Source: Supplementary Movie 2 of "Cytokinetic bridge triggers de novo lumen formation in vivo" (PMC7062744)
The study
The authors image living and fixed zebrafish embryos to ask what part cell division plays in building Kupffer's vesicle (KV), the left-right organizer. KV precursor cells gather into a rosette before a fluid-filled lumen forms.

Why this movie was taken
It belongs to the basic description of mitosis in KV, in a live embryo with no drug or laser treatment mentioned. Blue is Sox17:GFP-CAAX, marking the plasma membrane of KV cells. The other colours (cyan, magenta, yellow and possibly more) are all PLK1-mCherry, a mitotic kinase reported at spindle poles, kinetochores and midbodies of dividing cells. The authors surface-rendered and masked selected cells, so a colour tells cells apart and is not a separate marker; unselected cells show no PLK1. Each frame is a three-dimensional rendering. The left side is the merge; the right side appears to show the masked cells alone, set apart from one another. The printed clock runs from 0 to 48 min over 25 frames, about 2 min apart. The exact stage and scale are not given.

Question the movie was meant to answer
Which cells within the developing KV go through mitosis during this period, where and when, and how does their PLK1 signal change?

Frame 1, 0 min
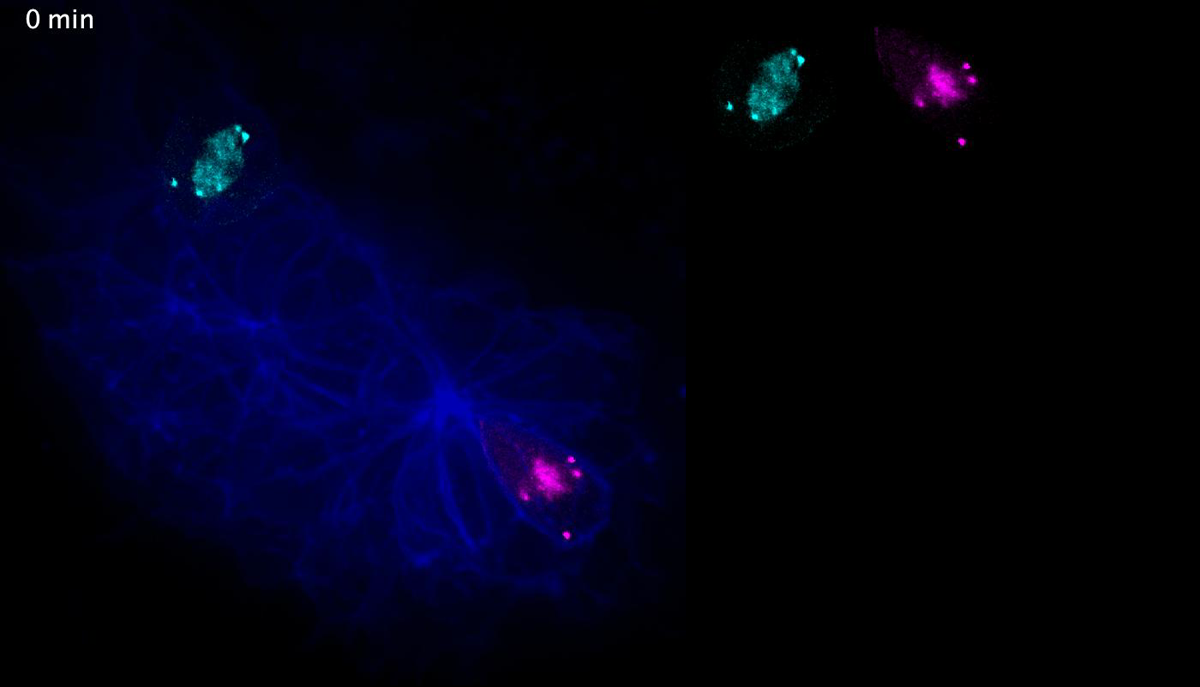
Kupffer's vesicle is built by Sox17-expressing precursors that, in other work, descend from dorsal forerunner cells. They gather with their apical ends at a shared centre, polarise into rosettes and then open a fluid-filled lumen, whose motile cilia later drive the flow that sets left-right asymmetry. This experiment asks which precursors divide while that architecture is being assembled. PLK1 should report the stage: it builds up toward mitosis at centrosomes and kinetochores, then moves to the midbody.

The precursors are now in a rosette stage, with elongated cells converging on a membrane-rich centre and no open lumen evident. A second, looser convergence suggests that several rosettes have yet to merge, one known route to the final single rosette (PMC10212091). Two selected cells carry mitotic PLK1. One is wedge-shaped and tapers into the main rosette centre, so it appears to keep its apical contact. Its compact PLK1 mass, probably kinetochores on aligning chromosomes, lies between flanking puncta that are likely spindle poles, suggesting prometaphase or metaphase with the spindle roughly across the cell's long axis; an extra basal punctum is unexplained. The other, at the cluster's edge, has a longer oval of PLK1 drawn out toward bright foci at its two ends, which fits early anaphase better than an intact prophase nucleus, though a tilted plate is possible. Masking hides PLK1 elsewhere, so other cells cannot be called non-dividing.

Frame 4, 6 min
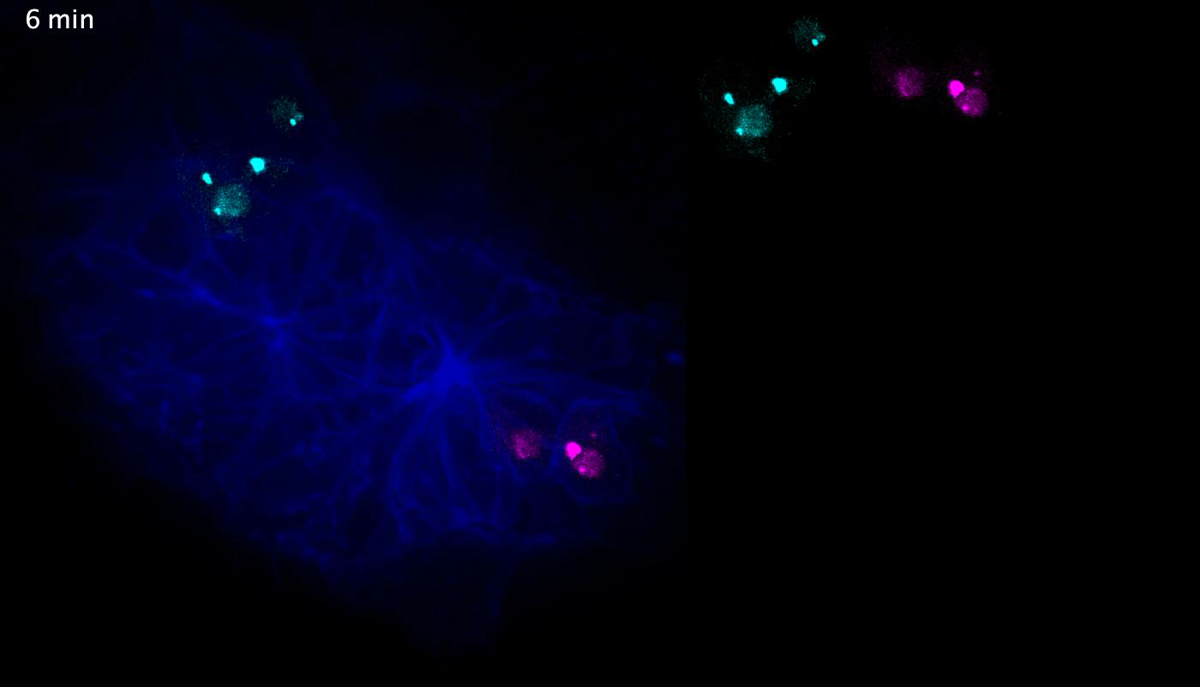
Both selected precursors pass from chromosome segregation into late cytokinesis within six minutes, and the rosette cell's division axis turns as it does so. In the rosette cell, the PLK1 mass splits into two sets by 2 min. PLK1 then gathers between the daughters at 4 min, as expected for the central spindle, and condenses by 6 min into one bright body, probably the midbody, with new Sox17-marked membrane separating the pair. The daughters' rounded nuclei dim, consistent with APC/C-driven PLK1 destruction at mitotic exit.

The spindle that lay about 70° from the direction of the rosette centre at 0 min gives chromosome sets about 35° from it at 2 min and daughters about 20° from it by 4 to 6 min. In projection, a division set across the cell thus becomes nearly radial, leaving one daughter nearer the centre and one farther out; tilt could exaggerate the turn. The inner daughter tapers toward the centre, but the outer's apical contact is unclear.

The edge cell segregates along its oval's long axis, with a row of midzone puncta at 2 min and a midbody-like focus from 4 min.

The two rosette centres draw about 15% closer in projection, hinting at convergence, though tilt could contribute. In cultured epithelia, midbodies can mark where apical membrane forms; whether this one does is open. No lumen is evident.

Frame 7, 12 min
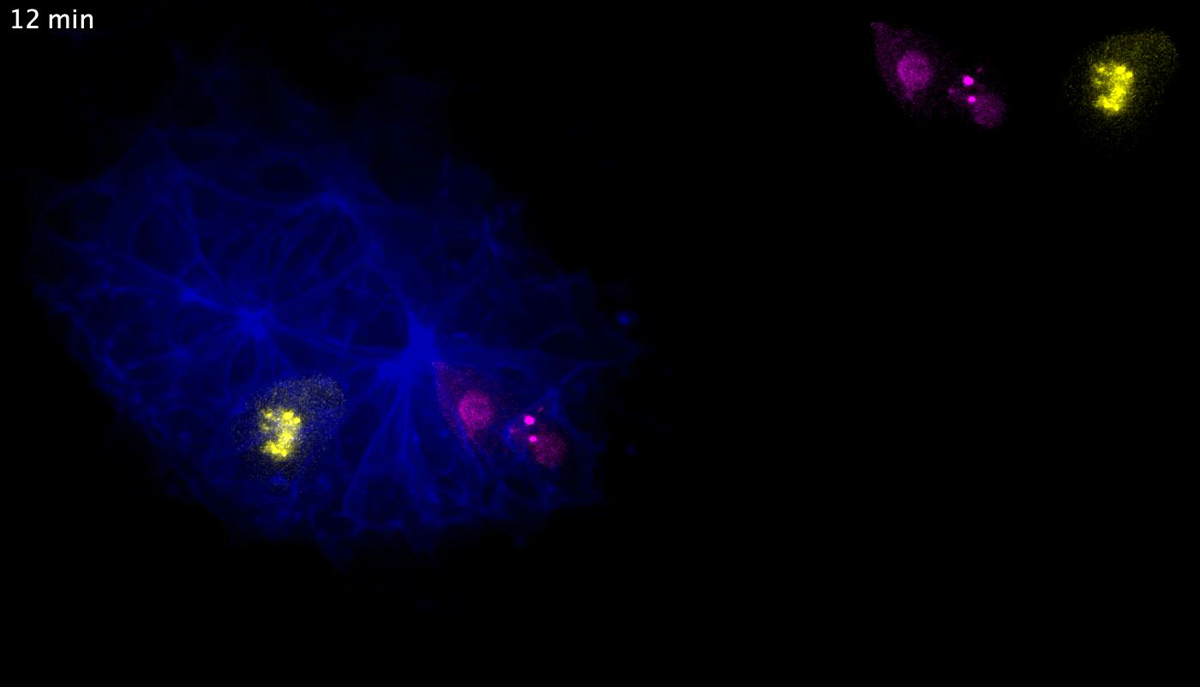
The first rosette division is completing, while a third precursor is now in mitosis. The inner daughter's faint cytoplasmic PLK1 outlines a taper that reaches the rosette centre at 10 and 12 min, so it probably keeps or has regained apical contact. Sox17-marked membrane separates it from its rounder sister, which shows no such extension. The presumed midbody shrinks sharply by 8 min, then persists beside the outer daughter's nucleus, away from the rosette centre, perhaps as a midbody remnant; a smaller punctum nearby may be a centrosome. The inner nucleus keeps dimming to 8 min, as expected at mitotic exit. Its brightening at 10 min comes with an even larger rise in the cytoplasm, so it reflects a rendering change and is no evidence of renewed PLK1 import.

The new cell lies peripherally between the two rosette centres. Its clustered PLK1 foci in an irregular band, with diffuse cytoplasmic signal, suggest kinetochores in prometaphase. It must have entered mitosis before 12 min; its sudden appearance, like the edge pair's disappearance by 10 min, probably reflects masking. The rosettes remain separate, without an evident lumen.

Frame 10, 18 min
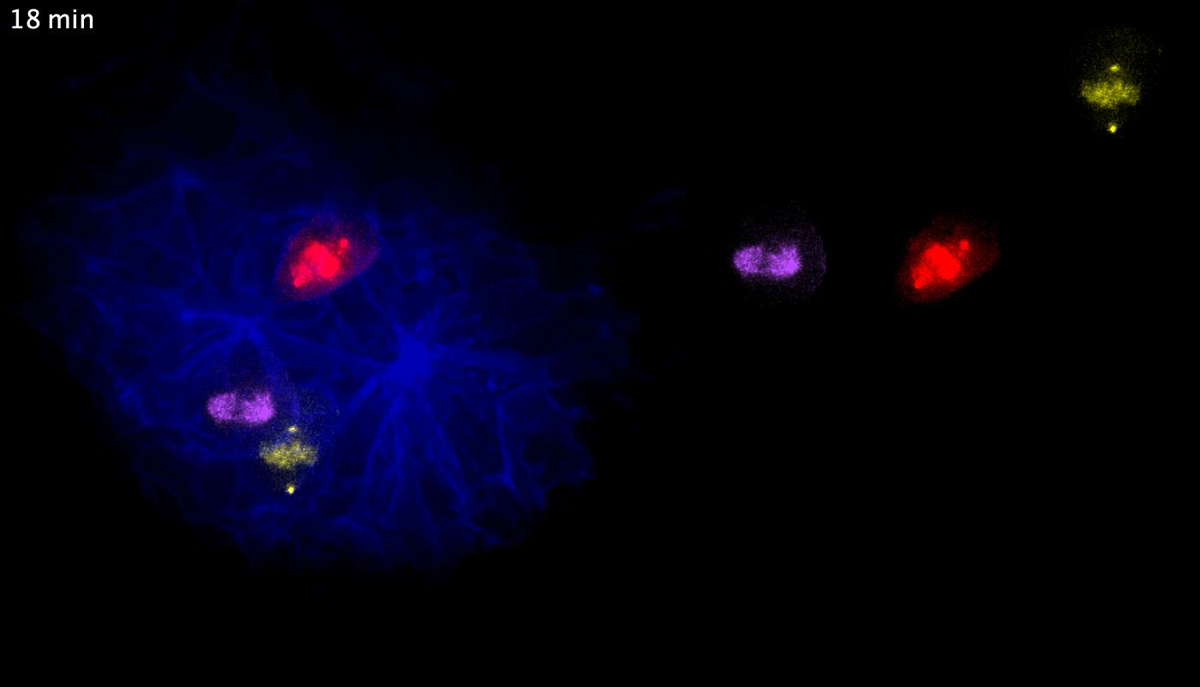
Three selected precursors are now in mitosis around the looser, second rosette, so division is not confined to the main one. The cell between the rosettes builds a bipolar spindle: its scattered kinetochore-like PLK1 gains flanking poles by 14 to 16 min and aligns into a narrow plate between two sharp poles at 18 min. This metaphase configuration supports the earlier prometaphase call. Its spindle runs inner to outer, which would place one daughter nearer the rosettes.

Its neighbour, already mitotic when unmasked at 14 min, has rounded but keeps a thin extension to the second rosette's centre, probably its apical attachment. Its PLK1 mass elongates into two lobes at 18 min, probably early anaphase across the direction of the centre, though a tilted plate is possible. Across the rosette, a third cell, newly shown, has a central PLK1 mass with flanking puncta along its long axis, suggesting prometaphase or metaphase. Both rosettes persist during these divisions, with no lumen evident.

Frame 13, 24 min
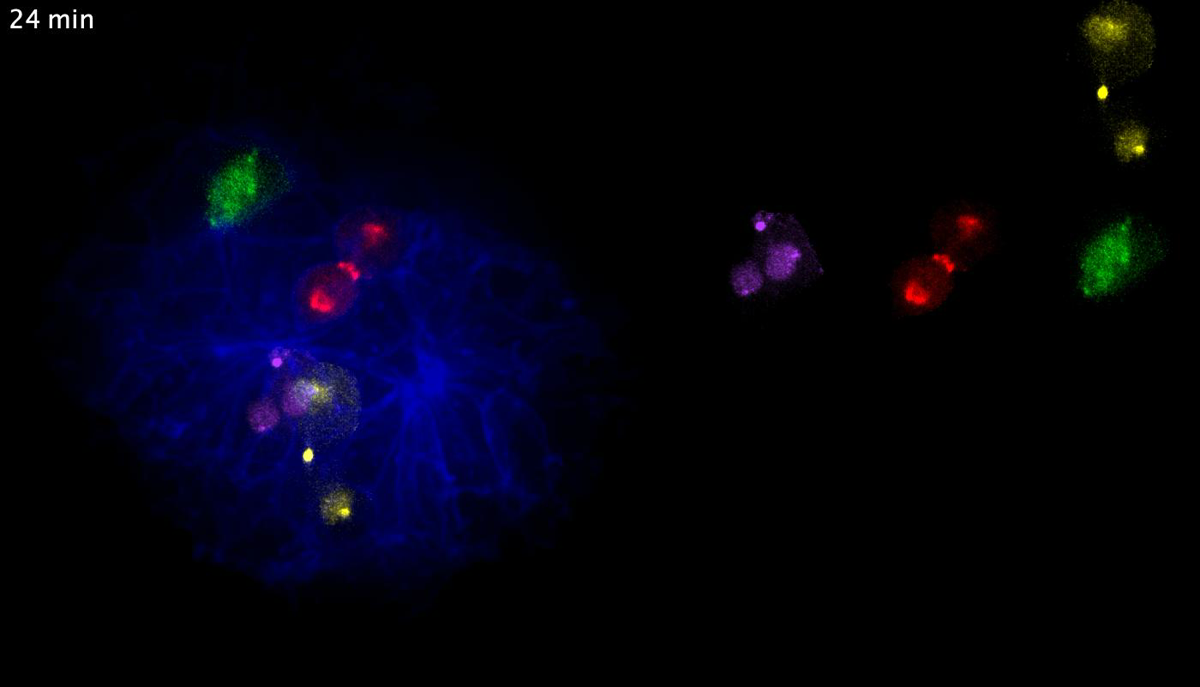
The precursors around the second rosette exit mitosis one after another, and they resolve their midbodies in different places. The cell with the apical extension had indeed been in anaphase: by 20 min its chromosome sets are apart, with an arc of PLK1 puncta beside them. By 22 min PLK1 has condensed into a midbody-like focus near the rosette centre, almost as far off the line between the daughters as the daughters are apart. This suggests that its furrow closed asymmetrically toward the apical side, which could leave both daughters with apical contact.

The neighbour between the rosettes goes from metaphase to a midbody in four minutes. It divides inner to outer, and its midbody stays between the daughters, farther from either centre.

Across the rosette, the third cell forms a plate at 20 min, enters anaphase at 22 and gathers PLK1 at the cleavage plane by 24. Beyond it, a peripheral cell shown from 20 min has an irregular PLK1 mass between two pole foci, probably prometaphase or metaphase; by 24 min the mass is drawn out nearly from pole to pole, suggesting anaphase onset. The cluster rounds up and the two centres come closer during these divisions, as in other KVs before the lumen opens (PMC12148018), though tilt could contribute. No lumen is evident.

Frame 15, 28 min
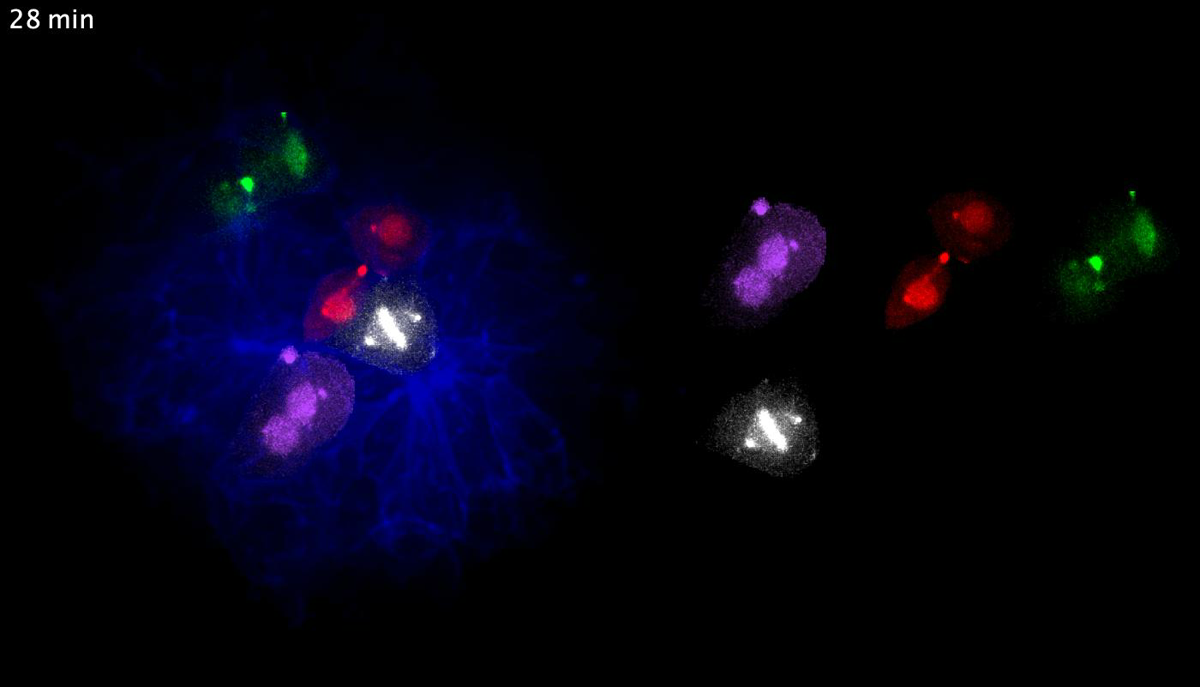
Another precursor divides beside the main rosette while its neighbours finish cytokinesis. Newly unmasked at 26 min, between the two rosette centres, it has irregular kinetochore-like PLK1 between two poles; by 28 min this is a sharp metaphase plate. The plate points roughly toward the main centre, so the spindle lies across that direction and could give both daughters apical contact.

The peripheral cell completes chromosome separation, with two sets and midzone puncta by 26 min and a midbody-like focus by 28.

Across the second rosette, the third cell's cleavage-plane PLK1 condenses into a midbody with a stalk toward the inner daughter, probably residual midzone microtubules. That daughter tapers toward the rosette; its sister is rounder. The earlier pair keeps its midbody-like focus near the same centre, supporting apical placement; its sudden brightening probably reflects rendering, since nuclei and cytoplasm brighten together. No lumen is evident.

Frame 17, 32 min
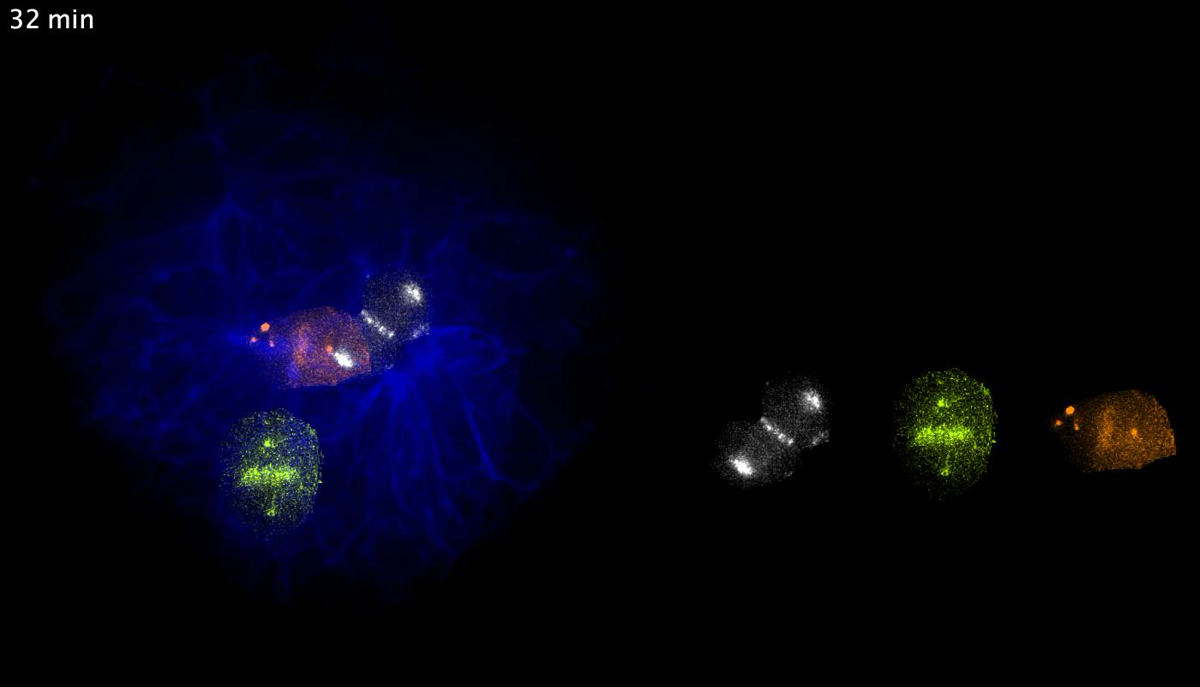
The precursor beside the main rosette goes from metaphase to an ingressing furrow in four minutes. Its chromosomes have reached opposite poles by 30 min, and by 32 min a row of PLK1 puncta crosses the narrowed waist, as expected when PLK1 loads onto central-spindle microtubules to promote furrowing. The cleavage plane still points roughly toward the main centre and both daughters lie close to it, supporting shared apical access, though no midbody has formed to show where the furrow will finish.

In the second rosette's pair, round nuclei were separate by 30 min while the midbody-like focus stayed near the centre, so apical placement outlasted nuclear reformation.

Two more precursors are newly unmasked at 32 min, both apparently in metaphase. A rounded outer cell has a crisp plate, its spindle pointing roughly toward the second rosette. Another, between the centres, tapers toward that rosette; its faint PLK1 band lies midway between two puncta that are probably its poles, so its spindle runs along the line between the centres. The other puncta at its tip lie beyond the pole, close to where the earlier pair's midbody sat at 30 min, and might be that midbody caught in the mask. The rosettes remain distinct, with no evident lumen.

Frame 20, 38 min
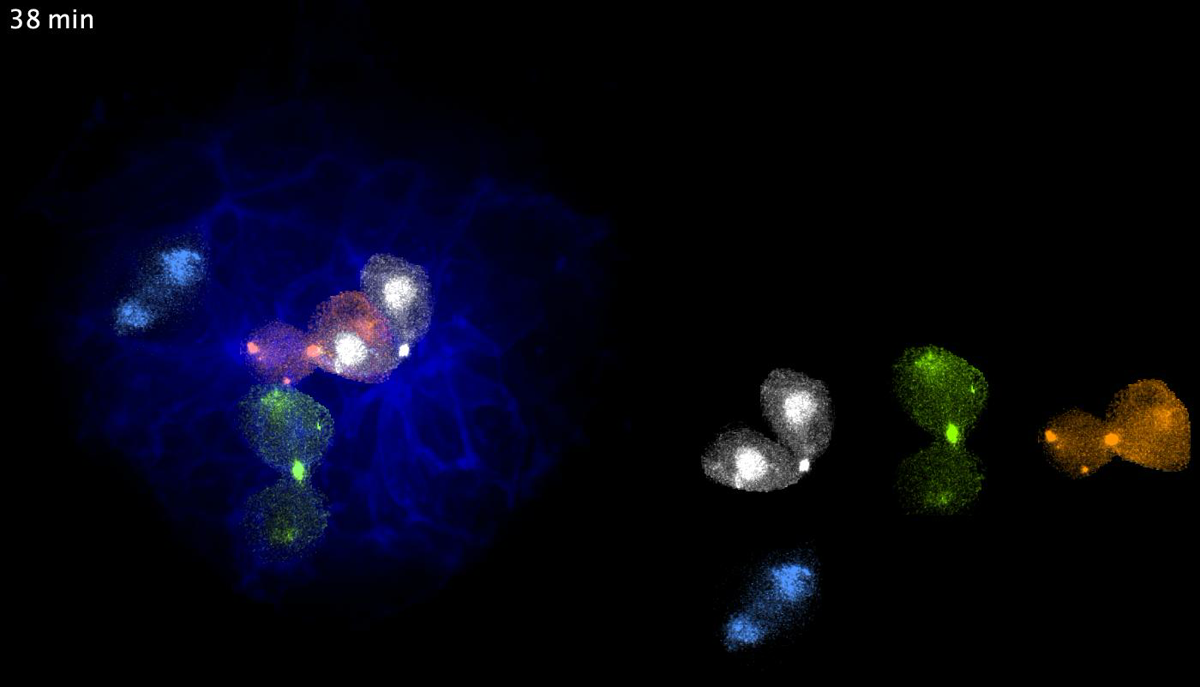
Four precursors move through late mitosis, and cytokinesis resolves differently in each rosette position. In the pair beside the main rosette, the row of PLK1 puncta collapses by 34 min into one midbody-like focus at the centre-facing edge. As the nuclei round up, the focus shifts from about a quarter to half of the inter-nuclear distance off the line between them by 38 min, and both daughters taper to it, which strengthens the case for an asymmetric, apically directed furrow and shared apical access.

The rounded outer cell loses its crisp plate at 34 min, probably at anaphase onset, then shows separated chromosomes and midzone puncta at 36 and a midbody at 38. It leaves one daughter nearer the second rosette and one farther out.

The tapered cell holds its metaphase band at 34 min, furrows at 36 and forms a presumptive midbody by 38. Its smaller daughter stays at the second rosette's centre, keeping a tip punctum that could be a centrosome, an older midbody remnant or the earlier pair's midbody.

A peripheral cell, newly unmasked in metaphase at 34 min, reaches anaphase by 38, its spindle roughly across the direction of that centre. No lumen is evident.

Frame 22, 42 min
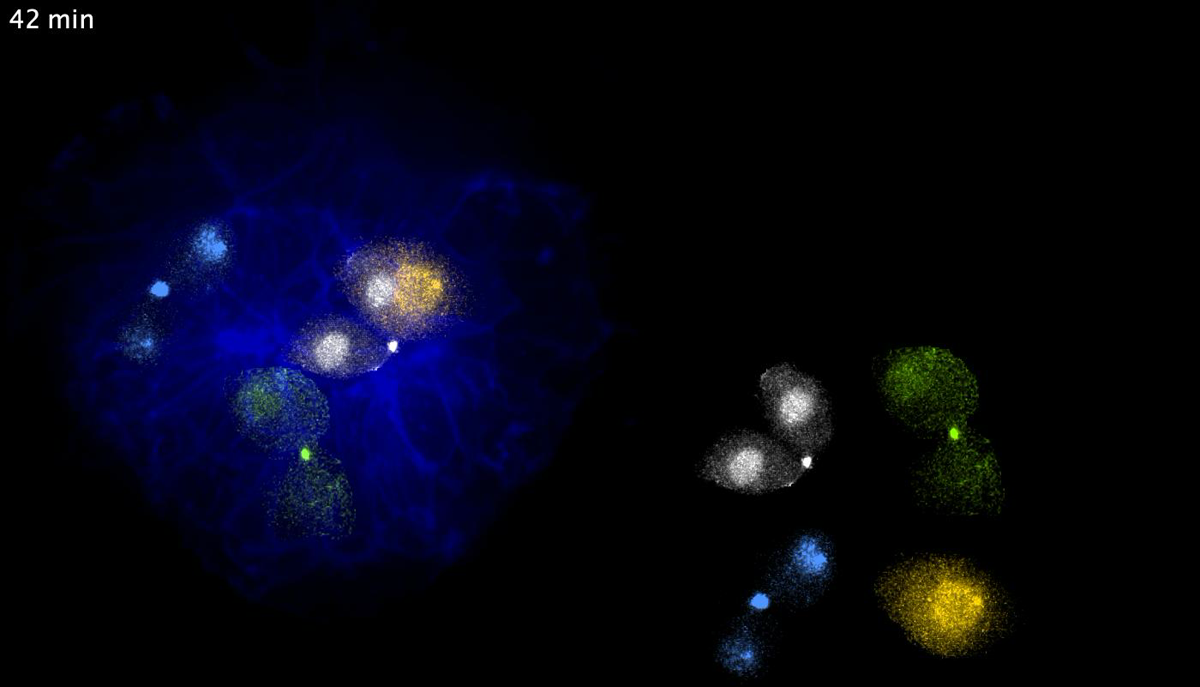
The peripheral precursor completes the familiar route from anaphase to midbody in four minutes. Its chromosome sets move further apart by 40 min as PLK1 puncta form a midzone row, and by 42 min these have condensed into one midbody-like focus between the daughters. That focus lies a little off the line joining them, on the side away from the second rosette's centre. This division lay across the direction of that centre yet did not place its midbody apically, so orientation alone does not set placement.

The pair beside the main rosette instead holds its midbody at the centre-facing edge, with both daughters tapering to it. Apical placement therefore persists at least eight minutes after the focus formed. In the outer pair, the midbody shrinks while the daughters stay joined there, consistent with a maturing bridge, though abscission cannot be judged.

The tapered pair's tip punctum resolves into two at 40 min, so a centrosome remains as plausible as midbody material; the pair is then no longer shown. A newly unmasked cell beside the main rosette has a broad PLK1 mass with a bright focus at one end and a fainter one opposite, probably metaphase or early anaphase seen obliquely, though prophase cannot be excluded. Membrane at the second centre now looks about as dense as at the main one. No lumen is evident.

